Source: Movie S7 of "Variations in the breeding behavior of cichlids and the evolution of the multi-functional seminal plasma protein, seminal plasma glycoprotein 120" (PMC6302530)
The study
The authors compare cichlid fishes, mainly from Lake Tanganyika, that fertilize their eggs in different ways, and test what the seminal plasma protein SPP120 does to milt and sperm. They make recombinant pieces of SPP120 in bacteria and add them to sperm under the microscope.

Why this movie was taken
It is one of a set testing different SPP120 constructs and controls. Here the construct is NofSPP, the N-terminal region alone. According to the methods, sperm of Oreochromis mossambicus are in 30 µl of activation solution (50 mM NaCl, 10 mM CaCl2, 10 mM HEPES-NaOH, pH 8.0) on an albumin-coated slide, and 3 µl of protein is added (final 10 µg/ml). The label says NofSPP was added 2 s into the movie. Single grey-scale view, no fluorescent marker; the methods state dark-field illumination. Text is at the right. No clock or scale bar is seen in the frames provided; frame interval not stated.

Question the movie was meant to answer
Does adding the N-terminal region of SPP120 change how the sperm move, and if so, how and when?

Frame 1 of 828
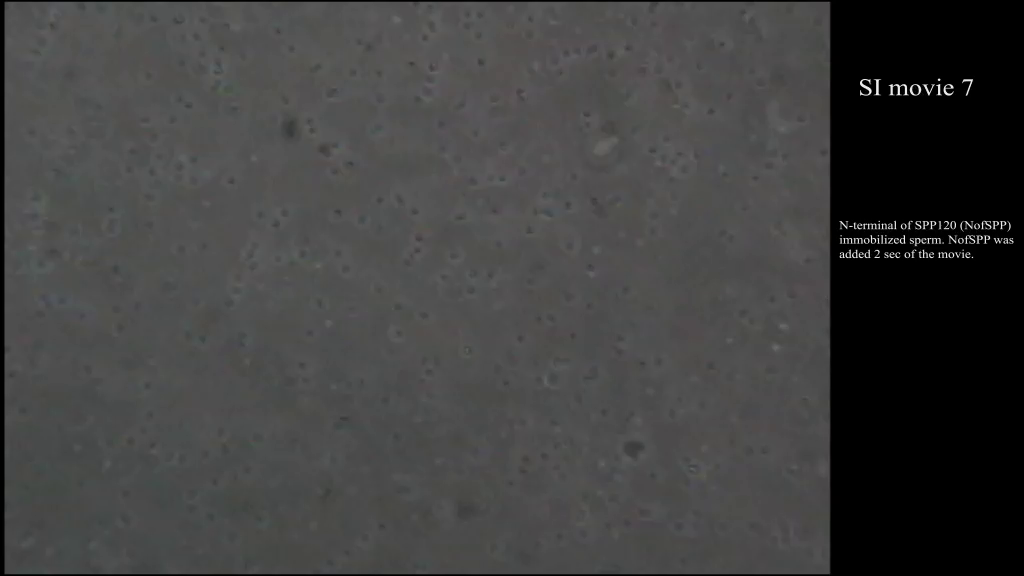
The system is a suspension of Mozambique tilapia sperm, each with a compact head, a small mitochondrial midpiece and one flagellum whose dynein motors burn ATP to bend the axoneme. Teleost sperm generally stay quiescent in seminal plasma and start swimming when released into water. In tilapia, the osmotic drop and a rise in intracellular calcium help trigger flagellar beating. The dilute, calcium-containing activation solution imitates that release, and the albumin coating keeps cells from sticking to the glass.

SPP120 is a seminal plasma protein linked in earlier tilapia work to sperm immobilization and aggregation, which could hold milt together until fertilization. The experiment asks whether its N-terminal region alone can stop swimming, and whether it does so without clumping cells.

By the label's timing, this frame precedes NofSPP. The sperm are scattered mostly as separate heads, with no large aggregates. Some heads line up in short beaded rows; these may be successive positions of swimming cells blended by the video, or simply neighbouring cells. The sperm are presumably activated, but one frame cannot show motility. Flagella are not resolved, so swimming must be judged from head displacement, distinguishing individual paths from the shared drift that adding liquid could cause.

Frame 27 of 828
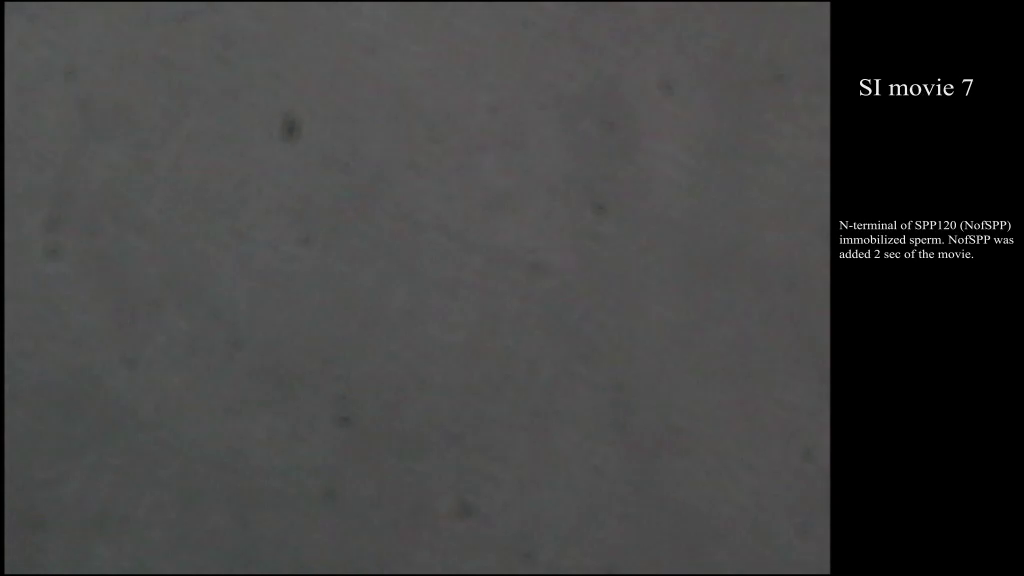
The sperm are already a mixed population before the protein reaches them. Up to frame 23 more than half of the clear heads change place relative to their neighbours, as cells driven by their own flagella would. Roughly two-fifths do not: they keep their spacing over these 22 frames, including several pairs and parts of the beaded rows, so they are probably quiescent, dead or loosely settled cells. These still heads share a slow drift of about one head-width, which points to weak flow or a moving slide and must not be read as swimming. The cells remain mostly separate. This partly motile state is the baseline against which NofSPP must be judged.

By frame 27 nearly all heads have vanished at once, leaving a few blurred specks. This is probably the addition itself: the 3 µl drop would stir the open drop and raise its surface, sweeping cells away or out of focus. It says nothing yet about immobilization. Binding to sperm may begin as the protein mixes in, but an effect can be assessed only once heads are visible again and the flow has settled.

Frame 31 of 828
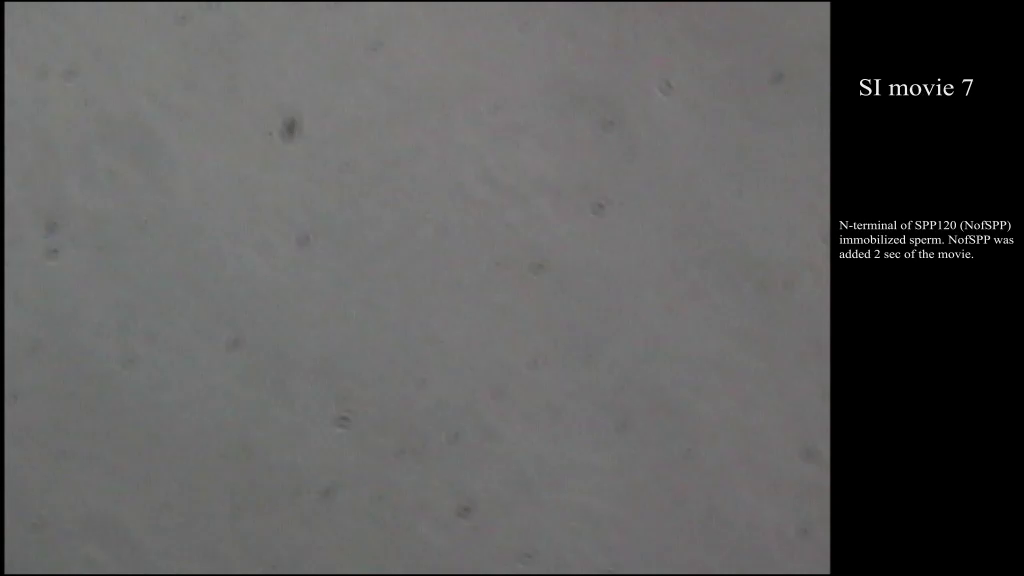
The sperm suspension is still in the disturbance of the addition, and the swimming population has not come back into view. By frame 31 the field is over two-fifths brighter than it was at baseline. This probably reflects the pipette or the reshaped drop surface redirecting the light.

The few specks that sharpen are not returning swimmers, because each one holds its place from frame 27 onward. Free cells, whether beating or paralysed, should be carried along by a stirred drop. The same specks lie at the same places in the buffer-control and full-length SPP120 movies of this set, so most must be dirt in the optics and not sperm on this slide. Their stillness is not evidence that NofSPP has immobilized sperm.

At the molecular level, NofSPP is presumably still mixing and may be meeting its first sperm surfaces. No loss of motility or clumping can be judged until free cells reappear.

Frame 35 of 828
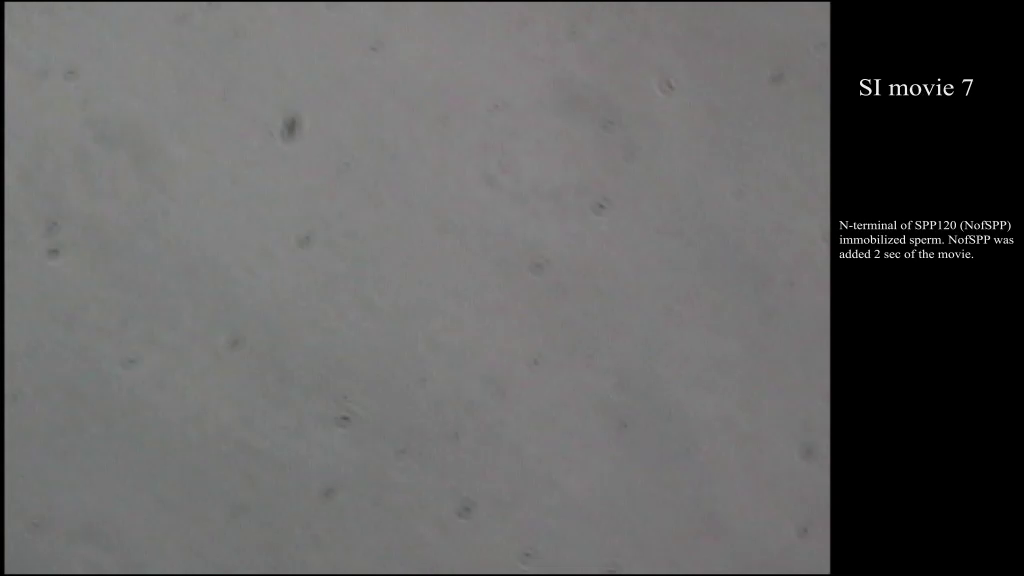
The free-swimming sperm are still out of view, so the system has not yet shown any response to NofSPP. Around frame 32 faint parallel streaks cross the field, and they have largely gone by frame 35. These are probably sperm or fine material carried past too quickly to resolve, which would mean the drop was still flowing. Swimming cells would be expected to head in many directions, so a shared direction points to bulk flow, although streaks this weak could also be an imaging effect.

The specks keep their positions and several become slightly crisper, which supports the view that they lie in the optics and not among the flowing cells. Flow would bring protein to the sperm much faster than diffusion alone, so binding may be under way, but neither paralysis nor clumping can be seen.

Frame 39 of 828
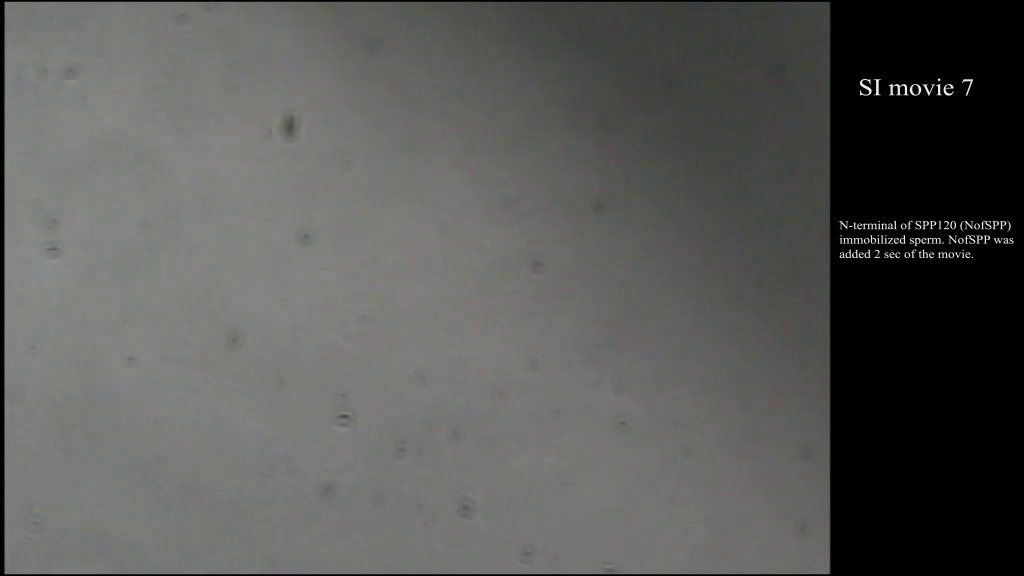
The sperm still show no readable response to NofSPP, because the free-swimming population has not returned to view. By frame 39 a broad, soft-edged shadow has spread over one corner of the field, which was evenly lit at frame 36. It is too large and diffuse to be a sperm aggregate and is more likely the pipette tip, or the bent surface of the drop, blocking the light.

The persistent specks keep their places, and those under the shadow only fade. Several change the tilt of their paired fringes together, as expected from a change in illumination angle rather than from cells turning or beating.

If this is the pipette, delivery may be under way or only just ending, so my earlier suggestion that NofSPP was already mixing in by frames 31 to 35 may have been premature. The time of first contact between protein and sperm therefore remains uncertain, and neither immobilization nor clumping can be scored yet.

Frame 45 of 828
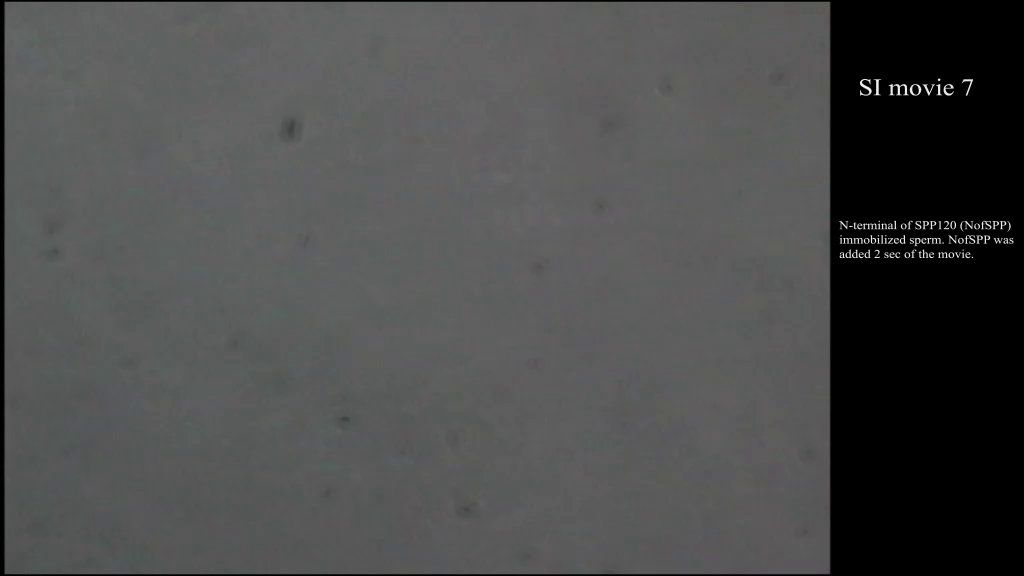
The free-swimming sperm have still not returned to view, so there is no response to NofSPP to read yet; the drop is still being disturbed. The shadow leaves one corner and appears at the opposite one by frame 40, the whole field is dark at frame 43, and light partly returns, evenly, by frames 44 to 45. Changes this fast and this broad fit a moving pipette or a rocking drop surface, and cannot be sperm clumping. Faint parallel streaks at frame 40 again hint at flow.

The persistent specks fade and reappear in the same places, as dirt in the optics would, and so say nothing about paralysis.

If delivery is still going on, NofSPP is probably reaching different sperm at different moments, so exposure may not start synchronously across the population. The fair test remains whether heads move independently once they come back into focus.

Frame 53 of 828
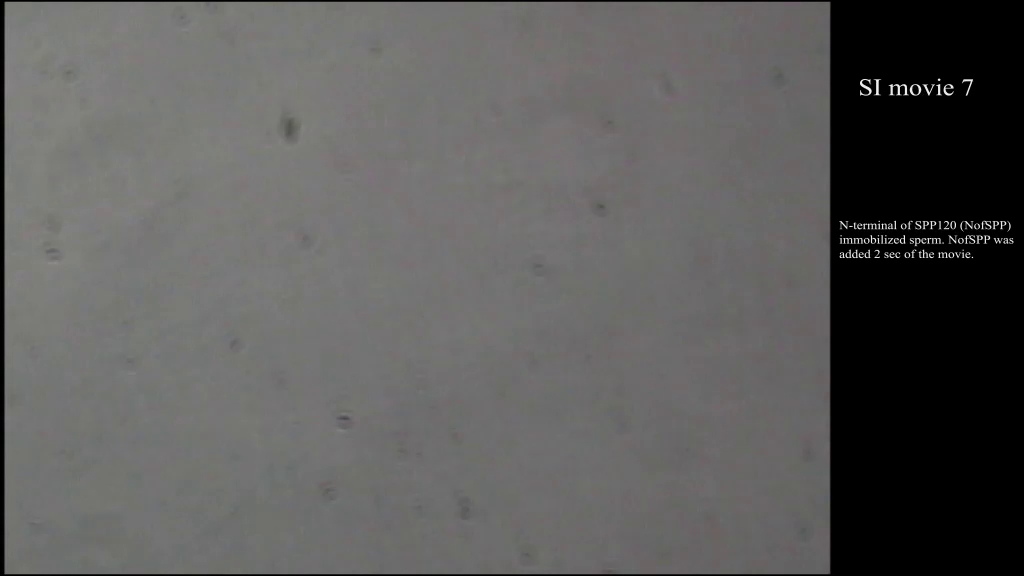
The free-swimming sperm are still missing from view, so the system shows no readable response to NofSPP. The light stays dim to frame 48 and has largely recovered by frame 52, probably because the pipette is withdrawing or the drop surface is flattening. If so, delivery is ending and the protein is now spreading among the sperm, though neither contact nor binding is visible.

The persistent specks sharpen without moving, and their fringes become clearer as light returns. A few faint specks also become visible near one corner. They could be newly arrived cells, but they hold their places between frames 52 and 53 and appear as the light recovers, so more dirt in the optics becoming visible is the simpler reading. Neither group shows that swimming sperm have stopped.

With better light the dense population seen before addition is still absent. Dimness alone therefore does not explain the loss; the cells have probably been swept away or lie outside the focal plane.

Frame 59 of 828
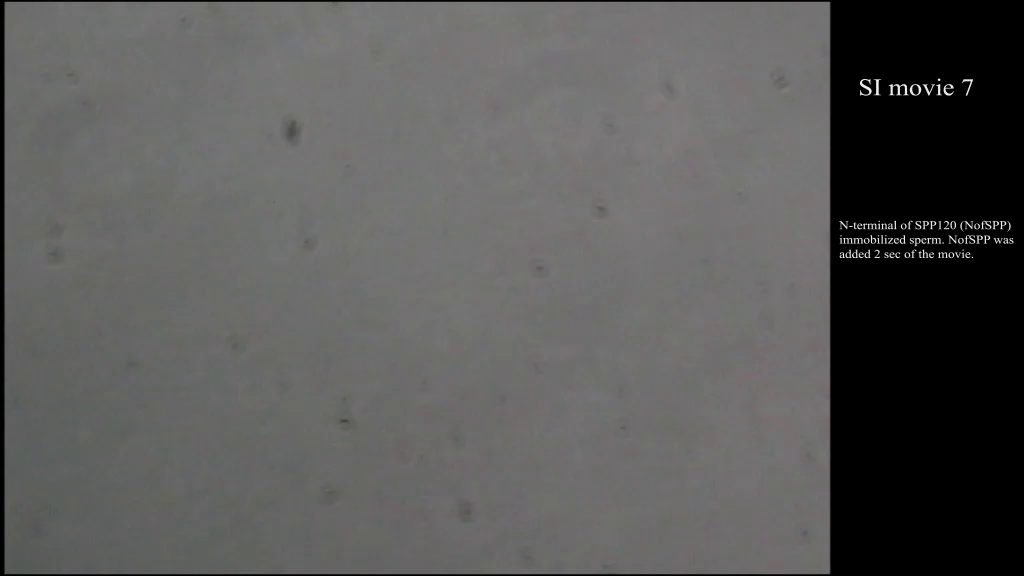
The free-swimming sperm remain out of view, so their response to NofSPP still cannot be read. The whole field dims again by frames 55 to 56 and brightens by frame 59, which suggests that the pipette or drop surface was still disturbing the light path. My suggestion that delivery was ending by frame 53 was therefore premature.

The same specks fade and return with the light, keeping their spacing, including the faint ones that became visible by frame 53. No head separates from this fixed pattern as a swimming cell would, and none gathers into a clump. The pattern is still best read as dirt in the optics, not sperm that have just been paralysed.

Protein may be mixing and binding to sperm elsewhere in the drop, but that is a guess. Immobilization can be scored only when a population comparable to the baseline returns to focus and the flow has settled.

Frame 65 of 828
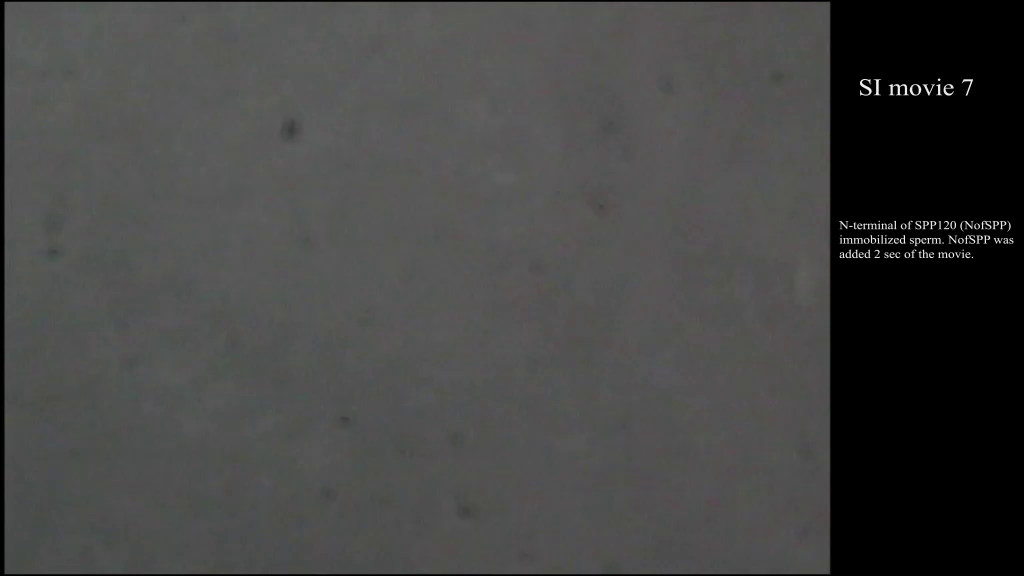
The free-swimming sperm are still out of view, so this interval shows neither immobilization nor clumping. The field darkens again between frames 60 and 63 and stays dim to frame 65. The fixed specks fade where they are, as they did in earlier dimmings, so their fading is not a cell response. A faint pale smudge near one edge at frames 64 to 65 is too diffuse to identify as sperm.

The repeated dimming suggests the pipette or drop surface is still moving. The frame interval is unknown, but if the movie runs at a typical 25 to 30 frames per second, the labelled 2 s falls near frames 50 to 60. My reading of frame 27 as the addition itself may therefore be too early: that disturbance could have been the pipette approaching. The sperm may only now be meeting NofSPP, so any delay before paralysis should not be counted from frame 27.

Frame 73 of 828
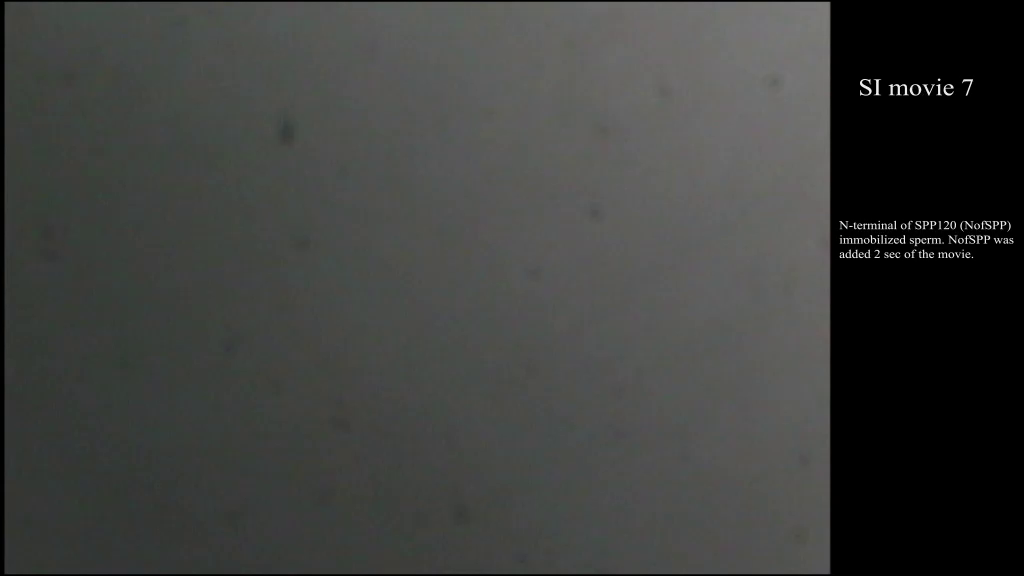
The free-swimming sperm are still out of view, so their response to NofSPP remains unread at frame 73. The drop does not yet seem to have settled: a faint pale band crosses part of the field at frame 68 and is gone by frame 72, when the light has become uneven, brighter on one side than the other. The band could be material carried past by flow or a refraction line from the liquid surface. It is too diffuse to call a strand of clumped sperm.

The fixed specks blur and shift very slightly, but together and with their spacing kept, as expected if the light path tilts or the slide is nudged. Beating cells would move independently, so these specks still say nothing about whether dynein-driven beating has stopped. If NofSPP has been delivered, it is probably being spread unevenly by this stirring, but neither its binding nor its effect on motility is visible.

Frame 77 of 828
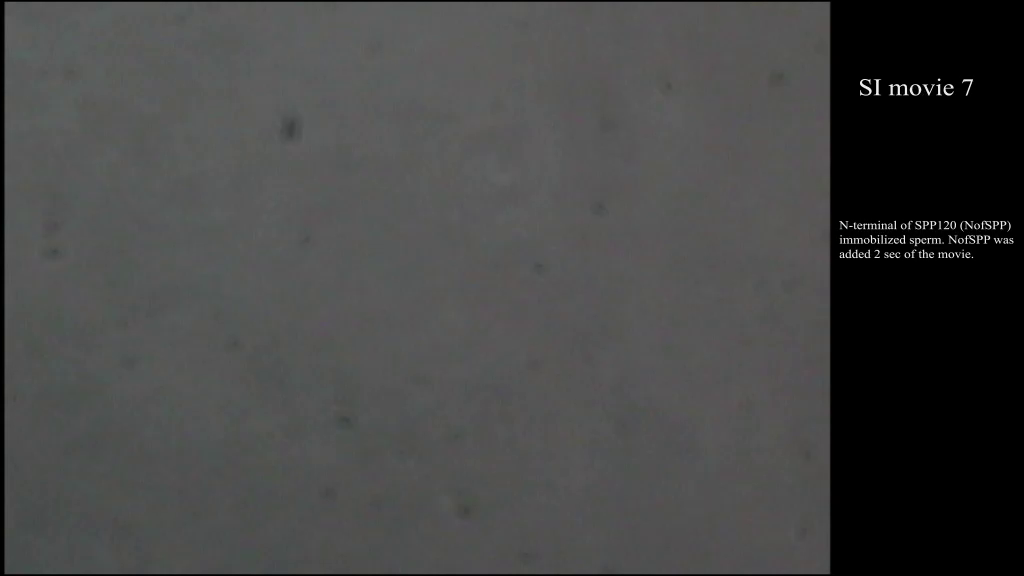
The free-swimming sperm are still out of view, so the system shows no readable response to NofSPP. The light becomes bright and even for a moment at frame 75, and the dense population of the baseline is still absent. This again means dimness alone is not hiding the cells: they have probably been carried away or lie in another focal plane. By frames 76 to 77 the field is dim again, so the pipette or drop surface has probably not settled.

The specks that stand out at frame 75 keep their spacing and make only a small shared shift, returning to their usual places by frame 77. That fits out-of-focus dirt in the optics seen under a briefly tilted beam; material on a nudged slide need not return exactly. None moves independently as a beating cell would, but that is no evidence of paralysis. NofSPP may be mixing in and binding sperm elsewhere; neither is visible.

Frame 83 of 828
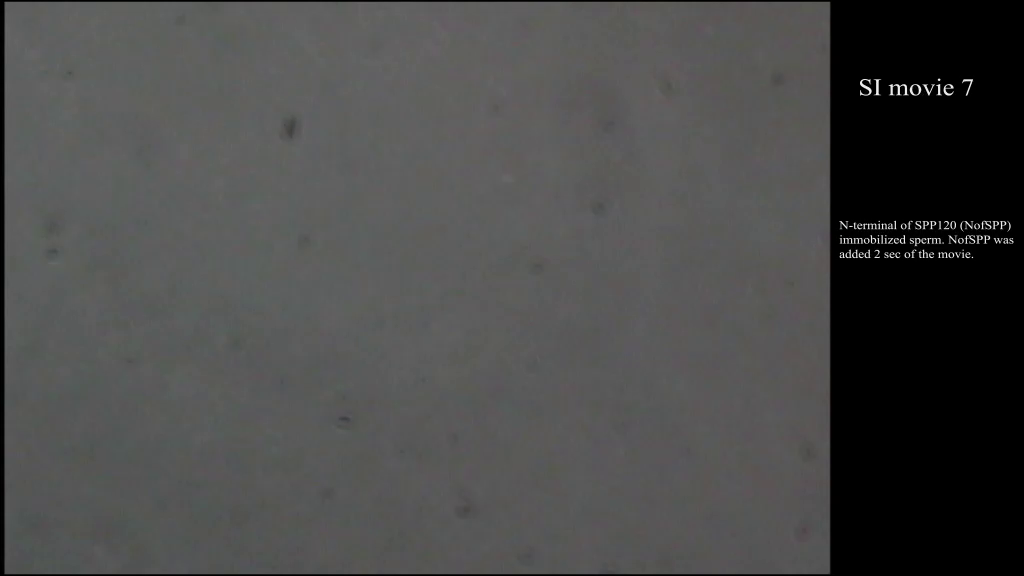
The free-swimming sperm are still out of view at frame 83, so neither continued swimming nor immobilization by NofSPP can be scored. The light dips at frame 79, recovers by frame 80 and then holds to frame 83. This could mean the pipette or drop surface is settling, but earlier recoveries did not last.

The persistent specks sharpen in place, and a few faint ones appear or become clearer by frame 83. Some of these could be sperm coming back toward focus, but none shows a path of its own, and the dense baseline population has not returned. A faint pale ring visible from frames 77 to 80 has nearly gone by frame 83. It may be an out-of-focus cell or a small bubble, and it is too indistinct to call a clump.

The label's statement that NofSPP immobilized sperm is the authors' conclusion; nothing here yet tests it.

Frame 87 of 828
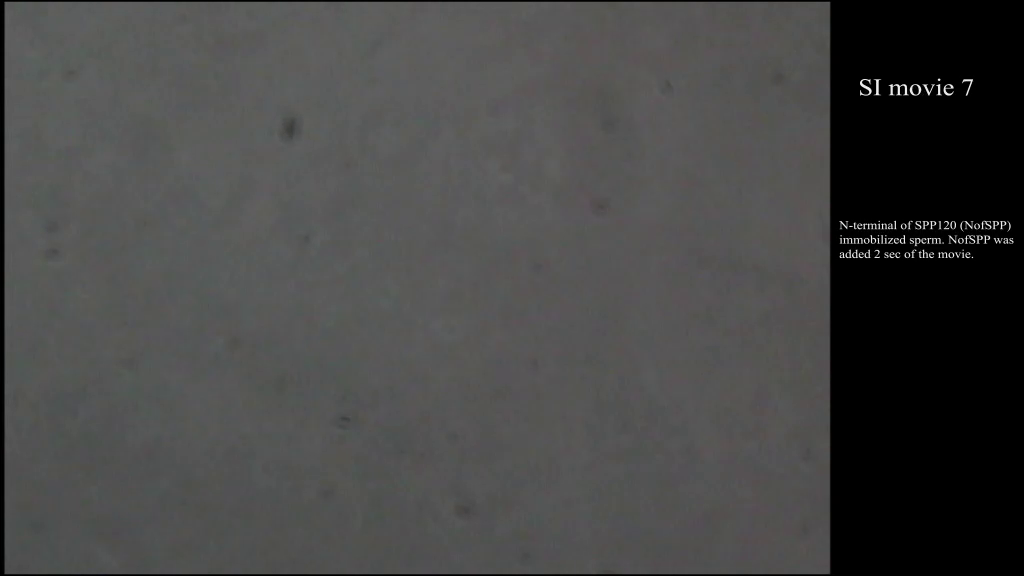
The free-swimming sperm are still out of view at frame 87, so there is again no response to NofSPP to read. The light stays nearly steady, only slightly dimmer, which fits a drop that is disturbed less than before, yet no swimmers have come back into focus.

The faint specks that became clearer by frame 83 fade again by frame 87, some almost to nothing, without leaving their places. This weakens my suggestion that some were sperm returning to focus: a returning cell should drift with the liquid or swim along its own path. The stronger specks also hold their positions, as dirt in the optics would. A very faint dark streak near one edge at frame 87 could be material carried by residual flow or a refraction line, and is too weak to call clumped sperm.

NofSPP may be spreading and binding sperm outside the focal plane, but that remains a guess.

